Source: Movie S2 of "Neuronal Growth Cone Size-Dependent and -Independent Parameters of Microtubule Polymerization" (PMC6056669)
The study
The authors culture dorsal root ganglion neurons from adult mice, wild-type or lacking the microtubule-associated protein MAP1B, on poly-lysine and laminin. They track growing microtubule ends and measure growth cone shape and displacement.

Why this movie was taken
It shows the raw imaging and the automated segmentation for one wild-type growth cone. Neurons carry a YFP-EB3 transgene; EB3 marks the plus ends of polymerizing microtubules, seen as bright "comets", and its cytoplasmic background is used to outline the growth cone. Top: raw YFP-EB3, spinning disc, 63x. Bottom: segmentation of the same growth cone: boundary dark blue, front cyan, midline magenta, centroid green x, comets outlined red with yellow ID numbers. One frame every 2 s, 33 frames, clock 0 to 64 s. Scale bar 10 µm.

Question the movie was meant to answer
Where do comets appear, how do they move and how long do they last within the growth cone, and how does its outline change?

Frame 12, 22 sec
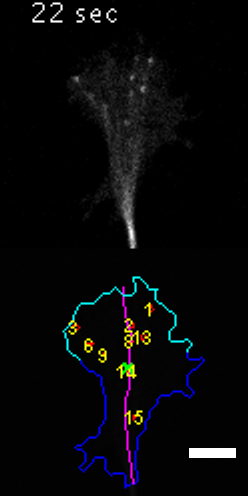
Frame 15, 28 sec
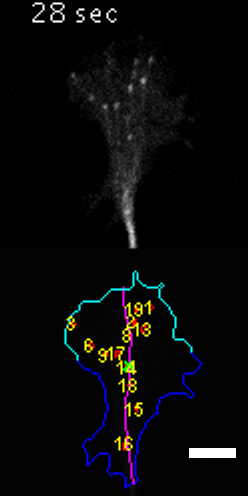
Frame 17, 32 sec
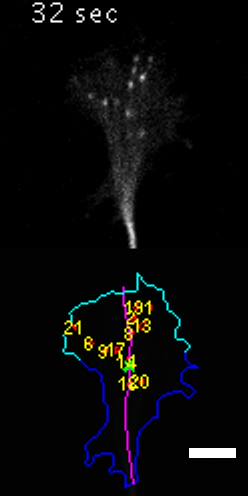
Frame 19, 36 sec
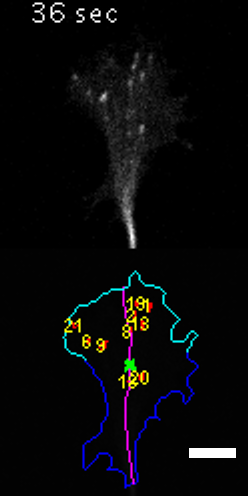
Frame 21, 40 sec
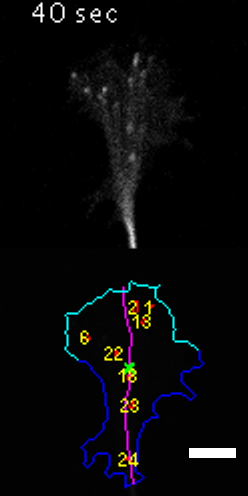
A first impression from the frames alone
One small site at the flank margin repeatedly holds EB3-positive microtubule ends. Frames: comet 3 arrives at about 22 s. A spot then stays within roughly 1 µm of that place until about 42 s, dimming at 30 s and brightening again as comet 21. Comet 6 reaches almost the same place at 60 to 64 s by the same line. Known from other work: plus ends can be captured or stalled at adhesions or by cortical proteins. Inference: this may be a local capture or barrier site that lets a stalled end regain its EB3 cap rather than collapse. The margin there does not advance, so the site is not simply where protrusion occurs.

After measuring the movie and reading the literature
Microtubule tips fade and regrow near cell edge
In one nerve growth cone, a growing microtubule tip appears to reach the edge, dim, slip back and regrow to almost the same point, but the same fading and return is seen at two other edge sites and one inner site of that cell, so nothing marks this spot as a special docking site.

EB3 marks microtubule ends only while they grow, so a spot that dims and brightens at the edge hints at an end stopping and restarting. The first reader saw one on the left flank and proposed a local capture site.

The tests that this needs could not be run: there are too few endings to compare with simulated stops, and no tubulin or adhesion label. The comparison I could make went against it.

What is seen is one spot with two visits. Comet 3 reaches the edge at 28 s, dims and lies 3-4 pixels back, then brightens to within half a pixel of its first turning point at 40 s, and is gone by 46 s. Other comets stay bright and drift is small, so focus and drift are unlikely. In its dimmest frames the spot is poorly located, so the setback rests on several frames agreeing. That it is one end shrinking and regrowing is inference.

The site is not singular. Of 16 automatic tracks in this cell, 4 show a spot that fades and returns 3-4 pixels behind: at this site, at two other edge sites, and at one well inside the cone. At two other sites the spot vanishes for a frame or two, so a second end could have replaced the first. Three of the four are near the edge although fewer tracked frames were there, which suggests more reversals near the edge, but four events are too few to test it. Comet 6 comes up a slightly offset track and is still advancing when the movie ends. The edge on this axis also creeps outward, contrary to the first reader. The other movies do not settle the matter: one unchecked case among 7 tracks in Movie 1, and unreliable tracking in Movie 3.

The source paper plots slowing near the front and suggests short growth and shrinkage there, while saying that shrinkage was not directly seen. The nearest paper I opened, PMC1971230, describes such a 'captured' state in myoblasts. What remains is a single traced example in a growth cone.

One by-product matters for anyone reusing this movie. Fig S1B shows the same cell with the same comet numbers as MAP1B-null with a 5 µm bar, while the caption says wild-type and 10 µm. The movie is about two-fold interpolated, and at 5 µm the area, about 159 µm2, falls in bins where the paper has only nulls. Genotype and scale in the caption are probably wrong, so distances should be halved and the event not credited to wild-type neurons.

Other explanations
1) Discrete capture site (adhesion or cortical protein): for, turning points 0.45 px apart in 2 visits and comet 6's approach; against, same behaviour at 2 other edge sites and 1 inner site, site empty 46-56 s, comet 6 not seen to stop. About 0.06.
2) Replacement by another end of the same bundle: for, new tracker ID 21, near-background signal at 32 s, empty frames at two comparable sites; against, no incoming comet at the named site. About 0.2.
3) Actin retrograde flow dragging a stalled end: for, rearward motion; against, most of the setback falls within one 2 s interval and EB3 dims with it. About 0.1, may contribute.
4) Focus, bleaching, drift or localisation noise alone: against, other comets bright, drift small, several frames agree; for, poor localisation at DoG 20-28. About 0.05.

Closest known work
Nearest opened: PMC1971230 (Straube & Merdes 2007, passages). Most microtubules reaching the cortex of control myoblasts switch to a dynamic 'captured' state of very short growth and shrinkage, near the cortex for minutes. Same: short reversals at the edge. Differs: many ends, myoblasts, minutes; here one spot for about 20 s in a growth cone, EB3 only. What is left as new: a traced single example in a growth cone, no new principle.
PMC6056669 (source, opened): suggests the same for growth cones from slowing and short tracks.
PMC4485311 (review, opened at passages): +TIPs and CLASP on pioneer microtubules; the passages read had no repeated single-site capture.
PMC6035287 and PMC6225807 (abstract openings only): CLASP suppression of catastrophes at barriers; microtubule-clutch model. Leads, not tests.

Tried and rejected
Drift, bleaching and focus rejected. Automatic stop map: too few clean endings for a clustering test. Path tracker jumped off comet 6. Automatic setback counter: usable in the main movie after checking by eye, not in Movie 3 (track swaps). Localisation simulation in a check: search box included comet 6, invalid. Outline area failed in some frames; only closed outlines of 14,300-15,100 px used. Searches for repeated capture at one growth-cone margin point found none.

